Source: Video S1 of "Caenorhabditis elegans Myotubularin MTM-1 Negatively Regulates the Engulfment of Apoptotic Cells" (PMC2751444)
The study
The authors examine how neighbouring cells engulf cells that die by apoptosis in Caenorhabditis elegans embryos, and what the lipid phosphatase MTM-1 (a myotubularin) does in this process.

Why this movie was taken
It follows one dying cell in a living embryo carrying ced-6(qx17), a weak loss-of-function allele with a mild engulfment defect, and treated with mtm-1 RNAi. A separate movie shows a control RNAi embryo. The single green channel is CED-1::GFP (transgene smIs34, ced-1 promoter), a transmembrane phagocytic receptor made in engulfing cells. The arrow marks the dying cell being followed. One panel, confocal time-lapse; embryos were mounted at the pre-comma or comma stage and imaged as stacks with 1 µm steps. Frames were collected every 1 min; the file has 5 frames, so about 4 min in all if none is repeated. No clock or scale bar is visible in the frames supplied.

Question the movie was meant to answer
How does the CED-1::GFP signal at and around the marked dying cell behave over time, if it changes at all, and on what timescale?

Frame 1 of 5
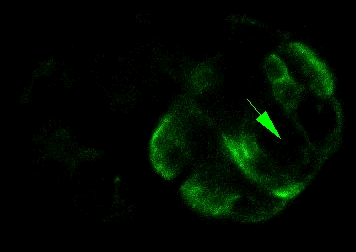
Cells that die in a *C. elegans* embryo are normally eaten by ordinary neighbours, which act as phagocytes. The neighbour's receptor CED-1 recognises the corpse, clusters on the membrane facing it and signals through the adaptor CED-6, while a parallel CED-2/CED-5/CED-12 pathway activates the Rac GTPase CED-10. Both help the neighbour extend membrane arms that close into a phagosome, and in wild-type embryos CED-1 then leaves the phagosome as it matures. Myotubularins such as MTM-1 remove the 3-phosphate from phosphoinositides, lipids that help control membrane remodelling and trafficking. Weak CED-6 function sensitises this embryo, so depleting MTM-1 could reveal whether the phosphatase restrains or supports engulfment.

At this moment the marked cell has no clear CED-1 cup or ring around it: the arrow tip lies in a dark area. A faint, nearly straight strip of CED-1::GFP bounds that area on the side toward the embryo's outer edge and runs on from a thin cell border. It could be an ordinary border or a first flat contact with the corpse. CED-1::GFP outlines other cells nearby much more strongly, so receptor-expressing potential engulfers are close by. The receptor has therefore not yet visibly bent around the dying cell, although recognition may already have begun. The corpse itself is unlabelled, so its death and shape cannot be judged from this channel; only the phagocyte's response can.

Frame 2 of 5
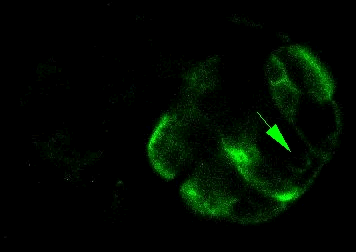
A neighbour is probably starting to curve CED-1-bearing membrane around the dying cell. The faint strip on the side toward the embryo's outer edge has sharpened and now continues into a dim, broken arc that bends under the corpse, where the previous frame had only diffuse haze. That fits the first step of engulfment, when the receptor collects on the phagocyte membrane touching the corpse and an early cup begins to extend. CED-1 could reach this patch by sliding within the plasma membrane or by delivery from internal vesicles, and the extending membrane itself would also add signal; this movie cannot separate these.

The arc spans somewhat less than half of a circle and the side facing the embryo's interior is dark, so the corpse does not look enclosed. A small shift in focus could also have brought existing membrane into view, particularly as CED-1::GFP also looks more compact at a nearby cell border. Recruitment therefore remains tentative until the arc strengthens or extends. If it does, a flat contact became a cup within about one minute, but the flank toward the edge was already faintly marked, so the true start may be earlier.

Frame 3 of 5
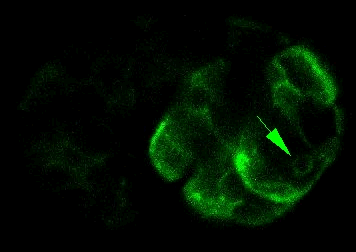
The engulfing neighbour now appears to have carried its CED-1-bearing membrane most of the way around the dying cell. The broken arc of the last frame has become a small ring, about a twentieth of the embryo's length across, enclosing a dark, unlabelled centre. The half toward the embryo's outer edge is strongest, while a short stretch facing the interior is barely above background. The cup therefore seems to have started on the outer side and spread inward, as expected if phagocyte arms extend around the corpse from a neighbour on that side. This strengthens the earlier, tentative reading of recruitment: faint strip to arc to near-complete ring in about two minutes. Rac-driven actin assembly probably pushes the arms forward while CED-1 holds them against the corpse.

In other work CED-1 still clusters around corpses without CED-6, so the ring does not by itself show restored signalling. Losing MTM-1 may preserve phosphoinositides that favour extension, but that needs the control for comparison. Other cell borders also changed, so a focus shift may contribute, and one optical section cannot show whether the phagosome has sealed.

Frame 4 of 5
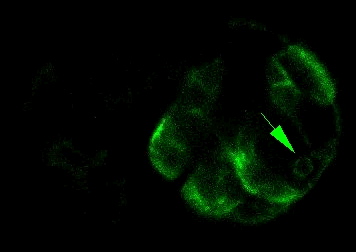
The neighbour's CED-1-bearing membrane now traces a more even ring around the dying cell, but a weak stretch remains, so closure is not yet shown even in this plane. The ring has kept its size, which suggests that the cup had already reached its full extent around the corpse. The stretch facing the embryo's interior, barely marked in the last frame, now carries about two-fifths of the signal of the rest of the ring, so arm tips may be meeting there or more receptor may be reaching it.

Much of the crisper look comes from darker surroundings: the ring did not brighten in absolute terms. CED-1::GFP at other strong cell borders dimmed by about a fifth over the same minute while the ring's contrast held, so any gain of receptor at the corpse is modest, and a focus shift could produce it. From a faint strip to a nearly full outline took about three minutes, so weak CED-6 function did not prevent rapid wrapping here once MTM-1 was targeted. CED-1 has not left the ring. In wild type its removal follows internalisation and involves retromer-dependent recycling (PMC3656144), so this is a cup about to close or a newly formed phagosome.

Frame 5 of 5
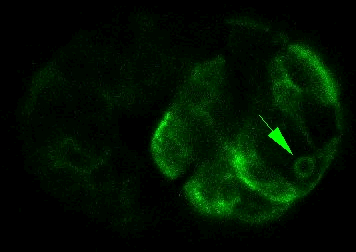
The neighbour now holds the dying cell inside a complete outline of CED-1-bearing membrane. The stretch facing the embryo's interior, the last weak part of the ring, now carries about nine-tenths of the signal of the rest, with no change in ring size. The phagocyte's arms have therefore probably met, and receptor lines the whole contact in this plane. The ring also gained contrast by nearly half while other strong borders rose only about a tenth, so more CED-1 has probably gathered at the corpse. The filled gap is the stronger evidence, because the whole image is less noisy and its faint signal is raised, which accounts for some of the smoothness, and a focus change could add to the brightness.

The receptor went from a faint strip to a near-complete ring in about two minutes, and its last gap filled over the next two. CED-1 has not begun to leave, so the movie captures wrapping but not phagosome maturation or corpse degradation, and sealing remains unproven. Rapid wrapping despite weak CED-6 function fits MTM-1 normally restraining engulfment, but only slower wrapping in the control would support that. Which lipid would matter is disputed: one view is PtdIns(3)P at the plasma membrane, another PtdIns(3,5)P2, and PtdIns(3)P has been detected only after engulfment is complete (PMC3260314).

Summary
In *C. elegans* embryos, neighbouring cells eat dying cells. The receptor CED-1 gathers on phagocyte membrane touching the corpse and signals through CED-6, while a parallel CED-2/5/12 pathway also promotes Rac-driven extension of membrane arms. Myotubularins such as MTM-1 remove the 3-phosphate from phosphoinositides that help control membrane remodelling and trafficking.

In this weak *ced-6* embryo treated with mtm-1 RNAi, the neighbours already carried CED-1 at 0 min, but only a faint, straight strip bounded the site of the marked cell, on the side toward the embryo's edge. By about 1 min that strip continued into a broken arc bending around the corpse. By about 2 min the arc had become a nearly complete ring, weakest on the side facing the embryo's interior. That weak stretch filled partly by 3 min and almost fully by 4 min, with no change in ring size. The phagocyte thus appears to have wrapped the corpse from the outer side inward, quickly, and then completed its CED-1 coat. CED-1 had not left by the end, so phagosome maturation was not seen.

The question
CED-1::GFP at the dying cell goes from a faint strip without a cup (frame 1) to a tentative arc (frame 2), a ring with a gap (frame 3), a ring with a weak stretch (frame 4) and a continuous outline (frame 5). Most of the ring forms within about two minutes, and its gap fills over the next two.

The movie answers the question clearly for the appearance of the ring, but only partly for its timescale. One-minute sampling, possible focus shifts and an uncertain start limit the timing, and removal of CED-1 lies beyond the end. One plane cannot prove sealing. In the control RNAi movie of the same genotype, sampled every 1.5 min, a partial CED-1 edge is visible by about 1.5 min, but a crisp, hollow ring appears only at about 7.5 min. That is about 6 min from first edge to clear ring, against about 3 min from arc to full ring here. This fits MTM-1 slowing engulfment, but it is one corpse each, and signal across the control corpse blurs its timing. How MTM-1 would act is disputed: PtdIns(3)P at the plasma membrane and PtdIns(3,5)P2 have both been proposed, while PtdIns(3)P has been detected only after engulfment, and MTM-1 is needed later for phagosome maturation (PMC3260314).

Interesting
1. The cup starts on the side toward a thin, CED-1-bearing layer at the embryo's edge, and the finished ring lies just inside that layer with a narrow dark gap between. A flattened surface cell, perhaps epidermal, may be the phagocyte. Confidence: low to moderate. Ventral epidermal cells engulf identified corpses in other embryos (PMC6107108). Test: label single candidate cells with a membrane marker and trace lineages in full stacks.

2. The ring stays the same size from frames 3 to 5 while its interior-facing gap fills, from about one-fifth to nine-tenths of the signal elsewhere in the ring. Receptor may keep arriving after the membrane has largely surrounded the corpse, or the arms may only then be meeting. Confidence: moderate to high for size and filling in this plane, low for the mechanism, since focus and image noise could contribute. Test: image CED-1::GFP with a general membrane marker in faster stacks, and bleach the ring to measure receptor delivery.

3. Other cell borders carry strong, uneven CED-1, including a patch that becomes compact by frame 2 and persists to frame 5, with no obvious corpse ring. CED-1 may collect at ordinary contacts, or these borders may be overlapping membranes. Confidence: low. Test: compare with a neutral membrane marker, and look in *ced-3* mutants, where most apoptosis is blocked.

